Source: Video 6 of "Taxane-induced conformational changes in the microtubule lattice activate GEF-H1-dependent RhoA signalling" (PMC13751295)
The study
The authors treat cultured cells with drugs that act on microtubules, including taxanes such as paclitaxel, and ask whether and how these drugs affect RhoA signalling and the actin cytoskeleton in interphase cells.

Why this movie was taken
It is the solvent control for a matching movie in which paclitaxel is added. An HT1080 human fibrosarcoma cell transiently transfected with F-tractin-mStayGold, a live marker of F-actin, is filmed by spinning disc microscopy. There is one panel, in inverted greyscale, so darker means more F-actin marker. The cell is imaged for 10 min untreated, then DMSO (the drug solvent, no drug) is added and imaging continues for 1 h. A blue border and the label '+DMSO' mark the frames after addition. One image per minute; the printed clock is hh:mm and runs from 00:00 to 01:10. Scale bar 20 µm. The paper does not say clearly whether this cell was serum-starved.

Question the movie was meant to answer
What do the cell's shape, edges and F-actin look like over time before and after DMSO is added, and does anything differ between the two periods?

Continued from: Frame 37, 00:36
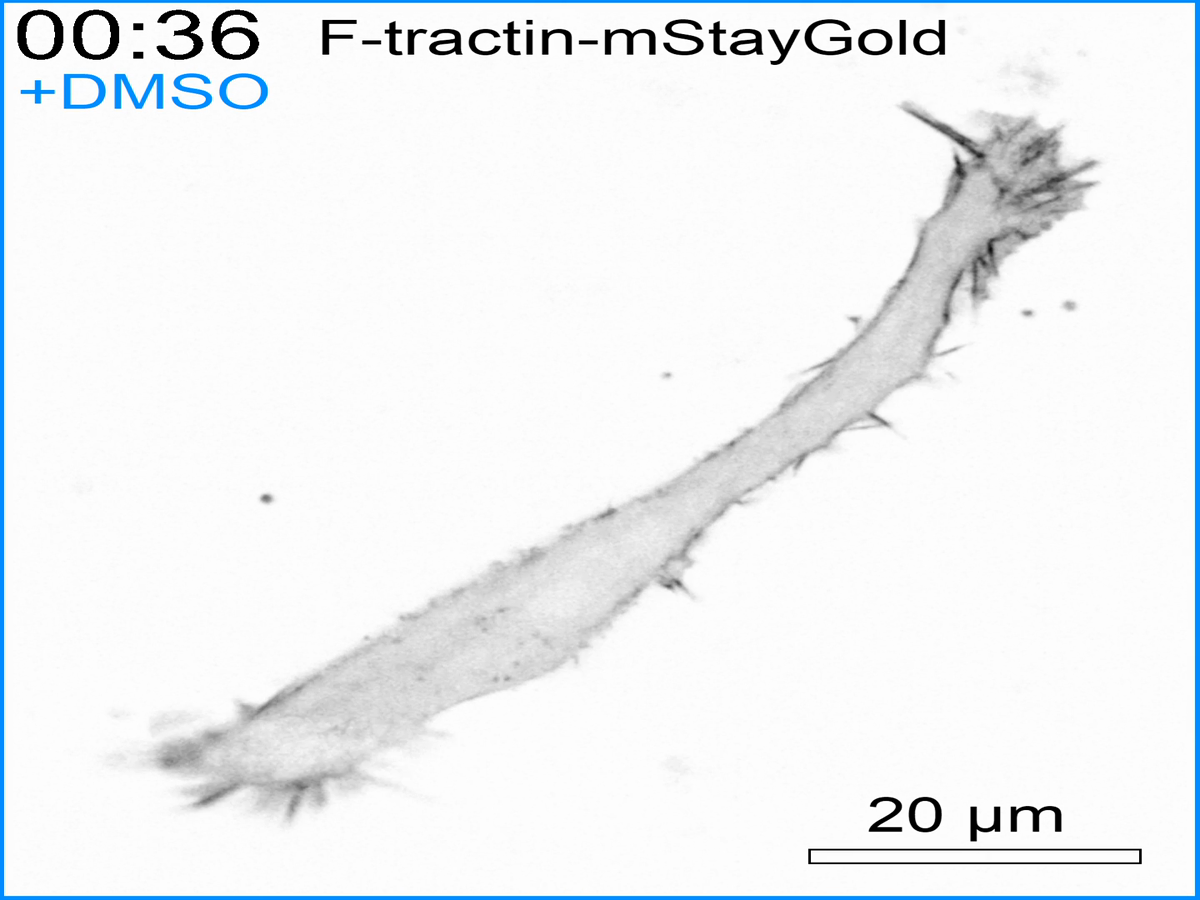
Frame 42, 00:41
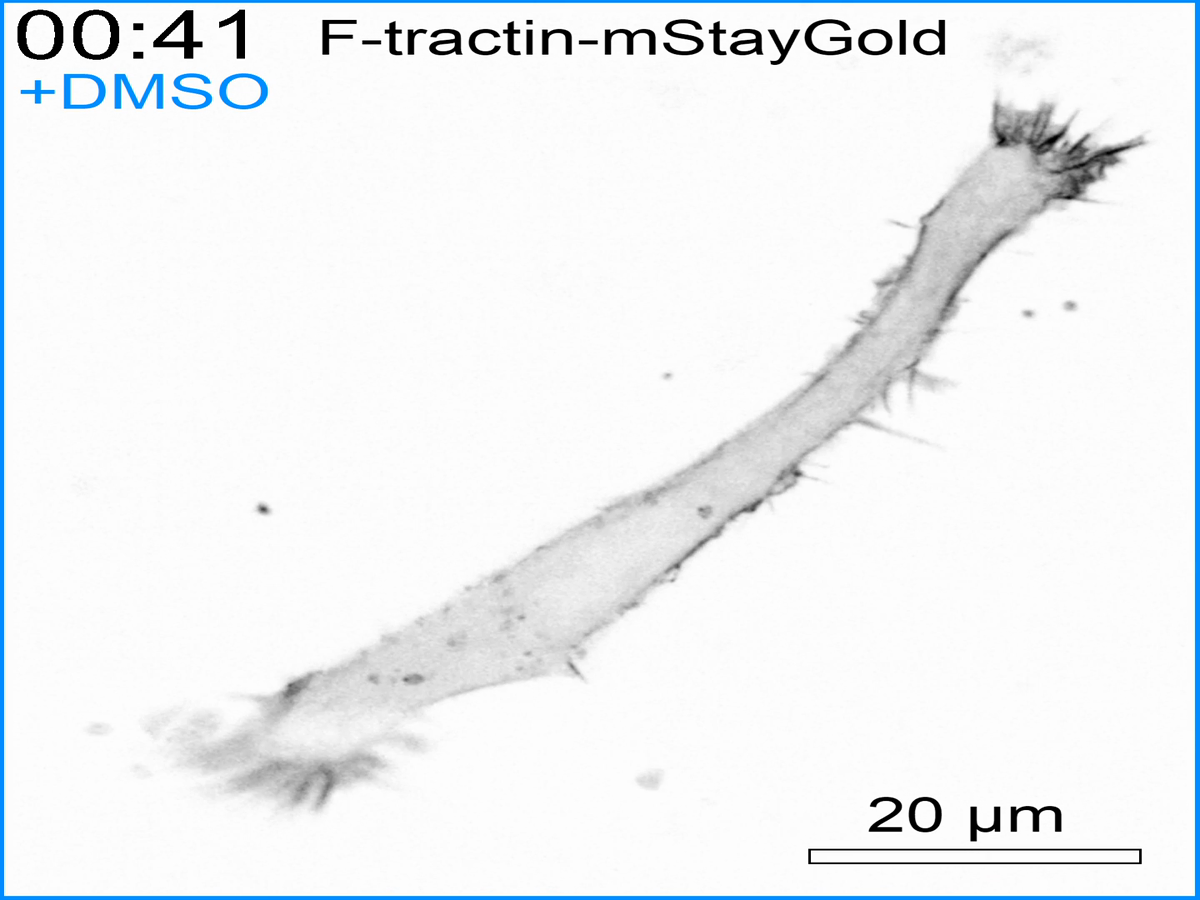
The cell consolidates its newest protrusion: cytoplasm moves into the base of the narrow end's fan, leaving a blunt, wider arm about 2–3 µm longer, mostly gained gradually. The fan breaks up from 00:38 into radiating spikes with small webs, and by 00:41 these form two dense clusters around the advancing tip. The long corner spike swings sideways by 00:37 and is gone by 00:38, so it was a transient bundle rather than a stable anchor.

Sheets and spikes return along both flanks, including one triangular sheet at 00:40 that collapses into spikes within a minute. This weakens my suggestion that the tip was starving the flanks of actin; local, independent turnover fits better.

At the broad end, projections blur and the sharply focused body edge recedes in the last minute, suggesting lifting or early withdrawal. Ring-like F-tractin puncta in the body could be actin-coated vesicles, possibly macropinosomes. Thirty minutes into DMSO, neither blebbing nor heavy stress fibres have appeared.

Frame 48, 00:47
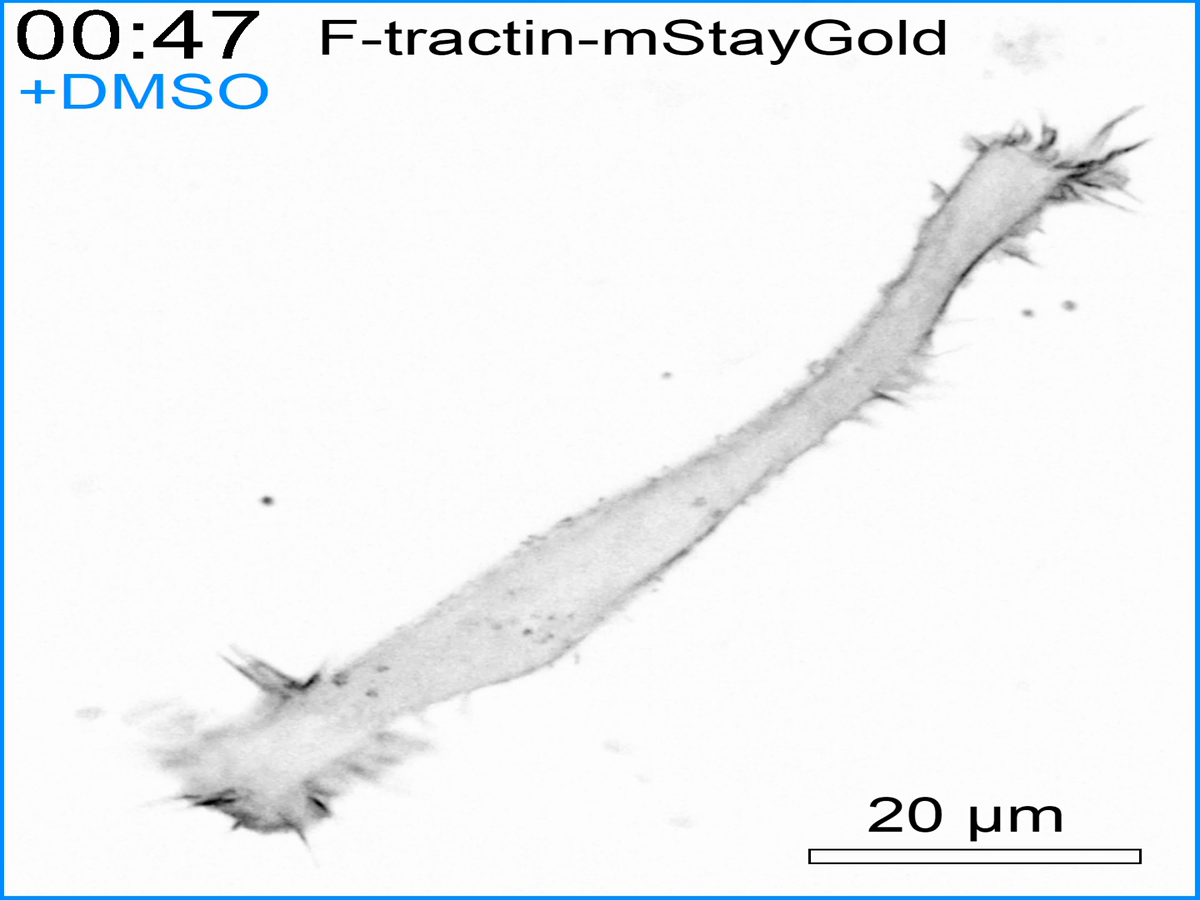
The cell stops lengthening at its narrow end: actin keeps assembling there, but the cytoplasm-filled tip gains no ground. The crown's two clusters become lopsided. One dwindles to short, curled ruffles, while F-actin gathers at the opposite corner by 00:43, then loosens into thinner, separate spikes by 00:47. Sheets along both flanks behind the tip fold into spikes within a minute or two. The tip flares slightly above a narrowing shaft, so protrusion may be balanced by cortical tension or poorly anchored; neither is measured.

The broad end revives. One spike cluster builds on its flank from 00:43 and lengthens to about 4–5 µm, and by 00:47 the outer margin is sharp and F-actin-dense, roughly 1–2 µm farther out. The withdrawal I suspected there did not follow; the end had probably lifted and has settled back, though a focal shift could contribute.

Both ends thus remain protrusive 36 minutes into DMSO, without blebs, heavy stress fibres or global contraction.

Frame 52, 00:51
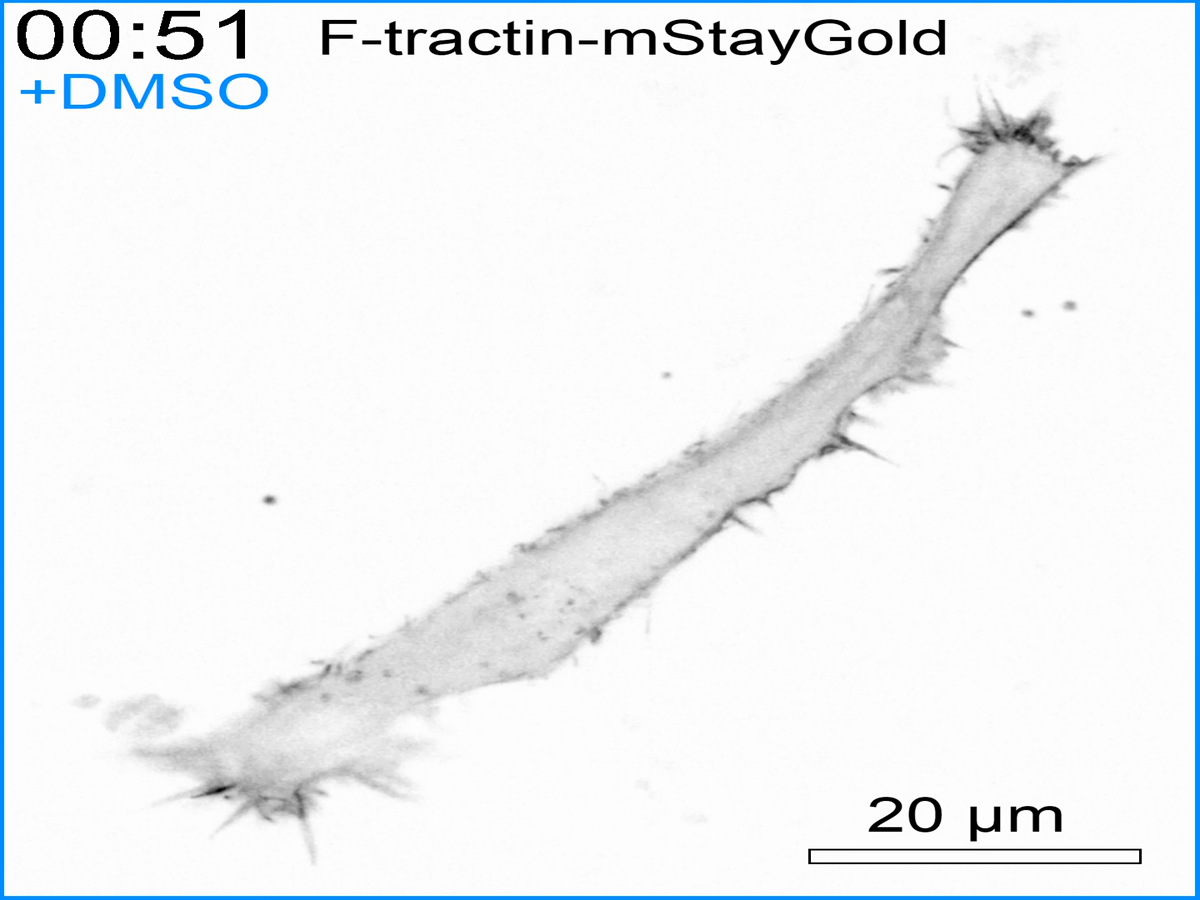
The cell shifts actin assembly from one corner of its narrow end to the other without advancing the cytoplasm-filled tip. The long spikes at the first corner gather into a brush by 00:48, thin after 00:49 and shrink to one short point by 00:51. Meanwhile short spikes line the opposite front and, by 00:50, thicken into a dense crown. Shared actin or regulators could link the two, but independent turnover would look the same. The shaft narrows behind the flared tip, where faint lengthwise fibres now converge, consistent with modest local tension on anchored corners; neither tension nor adhesions are labelled.

Nearer the body, the neck widens slightly, and a small sheet and spikes up to about 4 µm long grow from one flank, suggesting cytoplasm and protrusion are spreading there. The broad end's revival proves brief: its flank spikes fade by 00:50, and its dense margin splits into radiating spikes and draws in about 1 µm.

Forty minutes into DMSO, protrusions still relocate within minutes, without blebbing or global contraction.

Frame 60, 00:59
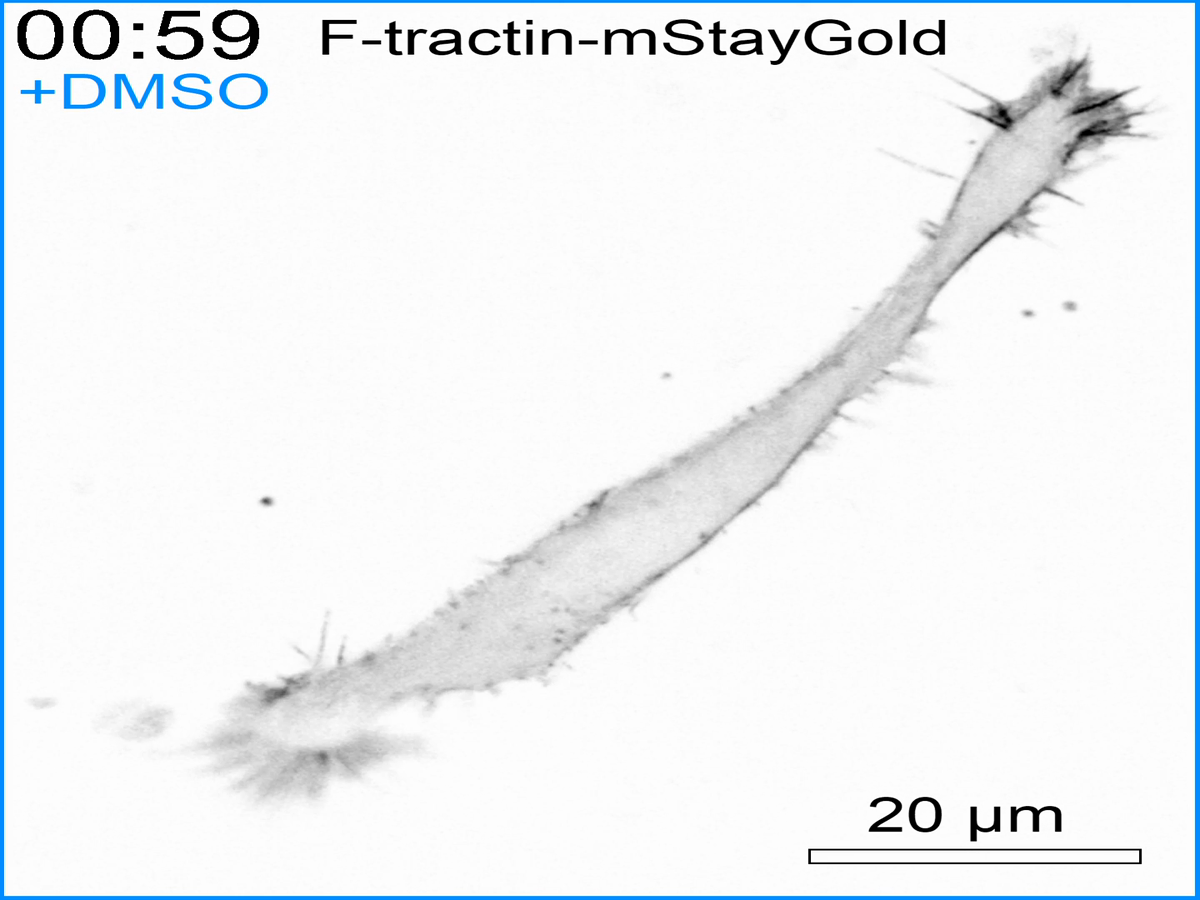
The cell resumes lengthening at its narrow end after more than ten minutes of stalling. Until about 00:55 spikes and ruffles turn over around a nearly stationary tip. By 00:56 a triangular F-actin sheet spans the spikes, and by 00:59 dense spikes and sheets surround a cytoplasm-filled tip roughly 4–5 µm farther out. Sheet assembly probably prepares the gain, with cytoplasm following.

The neck's flank lobe, which I read as spreading, proves temporary. Its spikes thicken at 00:52, then condense by 00:54 into one angular corner beside a concave, F-actin-rich edge, the shape expected of cortical tension pulling between adhesions. By 00:58 the corner has gone and the neck is slim, suggesting adhesion release. The mid-body bulges on the opposite flank beside the marker-poor oval, probably the nucleus, which has crept about 6 µm back toward the narrow end since around 00:30; the bulge may therefore be the nucleus pressing on the cortex, though redistributed cytoplasm could also do it.

At the broad end, sharp spikes become a blurred, shorter fan while the tip stays crisp, favouring lifting with possible withdrawal. Forty-eight minutes into DMSO, neither blebbing nor global contraction has appeared.

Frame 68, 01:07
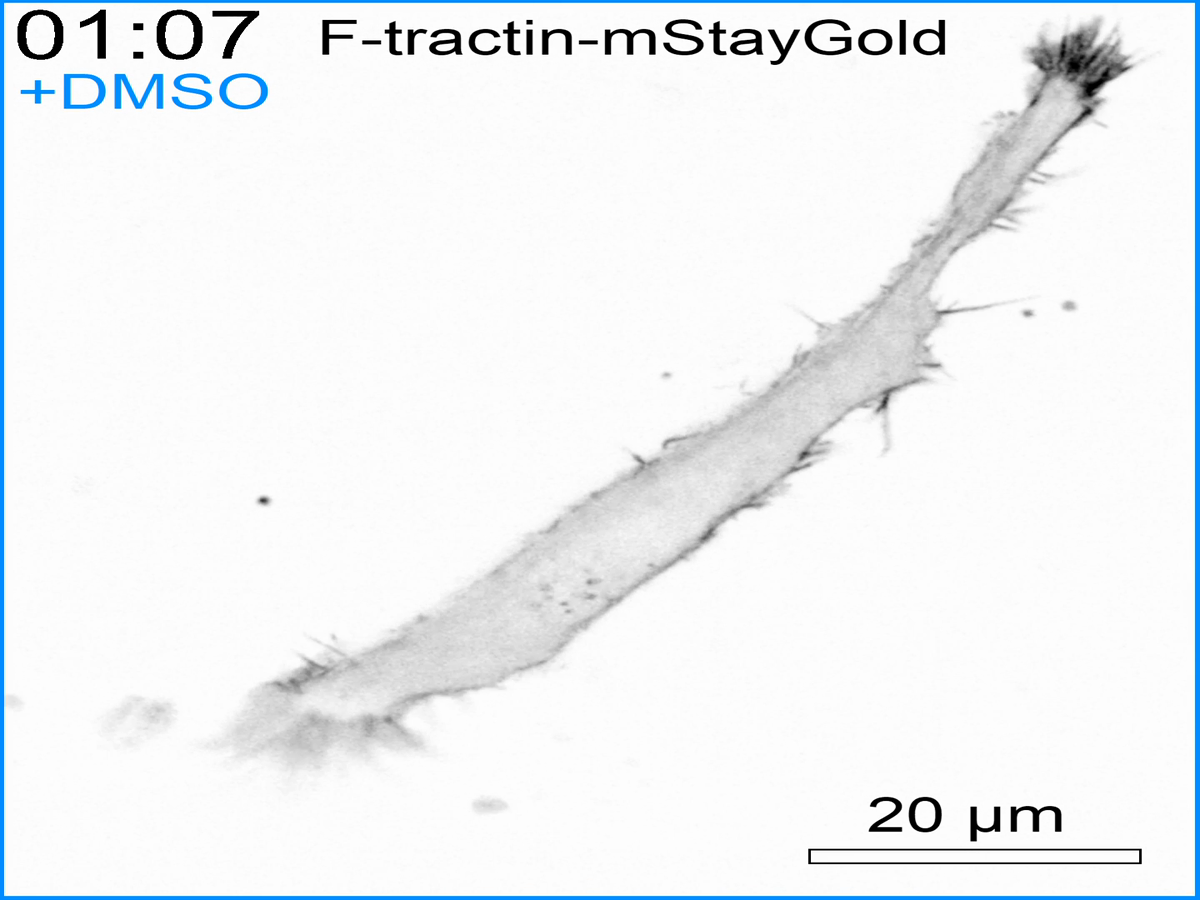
The cell opens a third protrusive site where the body meets the neck, repeating the lobe cycle seen there earlier. The neck thins by 01:02 while short spikes line the adjoining flank. By 01:03 F-actin gathers there into a dense cluster, which opens into a spiky fan by 01:04. Cytoplasm fills the site as the fan thins, leaving by 01:06 an angular lobe whose concave edge suggests cortical tension between anchored corners. One corner then bears a filopodium about 5–6 µm long. Local actin assembly probably starts the lobe and cytoplasmic pressure fills it, though neither pressure nor adhesions are measured.

The narrow end still gains about 3 µm, but its crown contracts into a compact brush and the shaft behind it slims, perhaps because cytoplasm is stretched along it or shifts to the lobe. The broad end's fan stays blurred and its margin draws in about 2 µm, consistent with lifting or slow withdrawal. The marker-poor oval, probably the nucleus, keeps edging away from the broad end.

Fifty-six minutes into DMSO, protrusions remain local and reversible, without blebbing, global contraction or, in the plane imaged, heavy stress fibres.

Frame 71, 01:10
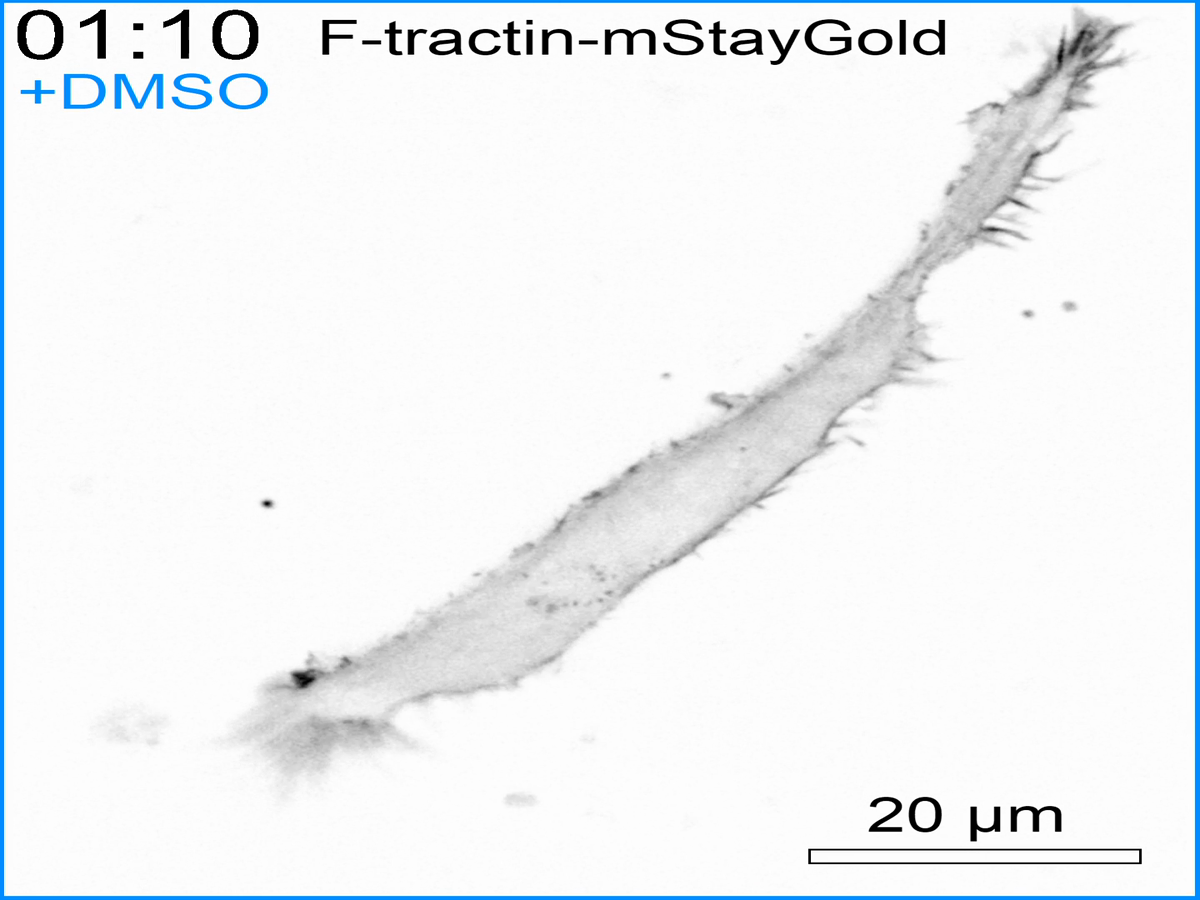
The cell is dismantling its third protrusive site within minutes of making it, completing another lobe cycle. The long filopodium swings and shortens by 01:08 and is gone by 01:09. Farther back on the same flank, several micrometres nearer the body's middle than the lobe, F-actin gathers into a separate dense, spiked corner at 01:08 that largely disperses by 01:09. The lobe's edge then draws in about 1–2 µm and carries only short spikes, while the neck stays slim, suggesting that weak adhesions yielded to cortical tension.

The arm beyond the neck widens, with spikes lengthening along one flank and a small ruffle folding on the other, so cytoplasm may have shifted there. The tip's compact brush loosens into a longer, narrower array. At the broad end, flank spikes condense into one F-actin-rich spot beside a still-blurred fan.

An hour after DMSO, the cell remains a spindle roughly 80 µm long, without blebbing, global contraction or, in the plane imaged, heavy stress fibres. Its marker-poor oval, probably the nucleus, lies about 9 µm closer to the narrow end than at 00:30, consistent with that end now leading. The active end has changed, but tail retraction and ruffling preceded DMSO, and the 10-min baseline is short, so nothing here clearly indicates a solvent effect; RhoA activity itself was not measured.

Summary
This HT1080 cell balances actin-driven protrusion at its ends against adhesion and, probably, actomyosin tension. At 00:00 it is a spindle about 80 µm long including spikes (allowing for a picture widened about 1.4-fold), with F-actin concentrated at both ends. By 00:04, before DMSO, it withdraws cytoplasm from its narrow neck while the distal fan stays partly attached, and by 00:10 a marker-poor oval, probably the nucleus, has moved about 12 µm toward the broad end. After DMSO appears at 00:11, the fan slips inward, but cytoplasm begins refilling the neck by 00:19. From 00:22 to 00:36, spikes and thin sheets rebuild this end and cytoplasm fills behind them. The tip stalls around 00:41–00:55, then advances again, ending more than 20 µm beyond the retracted anchor's position at 00:19. The oval rests until about 00:30, then creeps about 9 µm back toward the narrow end by 01:10. The broad end ruffles, lifts or withdraws, and is about 5 µm farther in at 01:10, although its blurred edge hides part of it. Small lobes form and collapse near the neck at 00:51–00:58 and 01:03–01:10. The cell thus relocates protrusion repeatedly while keeping its spindle shape.

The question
Partly answered. In both periods the cell is a spindle with a thin cortex and spiky, ruffling ends, and shows no blebs or global contraction (00:00, 00:19, 00:36, 00:51, 01:10). In the matching paclitaxel movie, by contrast, an HT1080 cell blebs and shortens from about 80 to about 45 µm within four minutes of the first drug frame. What differs here is where the cell protrudes: the narrow end retracts before DMSO (00:04), then regrows after it (00:19–00:36, 00:55–01:10), and the oval stops, then reverses. The oval's stop falls close to the addition, but regrowth builds gradually and ruffling began untreated, so spontaneous change is the simpler explanation. Faint lengthwise fibres, clear before addition, fade at 00:11 and stay largely out of view. Specks on the glass blur in the same step, so focus probably moved up for the rest of the movie; stress fibres on the cell's underside therefore cannot be compared fairly between periods. One cell with 10 untreated minutes against 60 treated cannot exclude a slow solvent effect, and RhoA activity was not measured.

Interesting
First, the cell seems to reverse its polarity, rebuilding a retracting tail into its main protrusive end while the probable nucleus first moves toward the broad end and then back. I am sure of the regrowth and fairly sure of the reversal, less sure that the oval is the nucleus. Other cells on narrow tracks also repolarise spontaneously end to end (PMC7153896). Longer untreated tracking with a nuclear dye, a centrosome marker and Rac1 and RhoA biosensors would test it.

Second, flank lobes near the neck go from spikes to a cytoplasm-filled lobe, then a concave edge and collapse, within about 10 minutes. They may be failed protrusions whose young adhesions yield to tension. The sequence is visible twice; the cause is a guess. Paxillin imaging and ROCK or myosin II inhibition would test it.

Third, two faint marker-positive patches near the ends behave differently. The one beyond the narrow end starts at the longest spike's tip, moves about 5 µm inward as the fan retracts (to 00:20), then about 10 µm outward as the tip regrows (to 00:42), so it is not a remnant left behind; it may be raised or tethered material joined to the tip by fine fibres. The main patch beside the broad end, clear from 00:36, stays nearly still as that end draws away, so it could be a membrane remnant or migrasome-like material. Out-of-focus debris could explain either. A membrane dye, tetraspanin-4 and z-stacks would distinguish them.

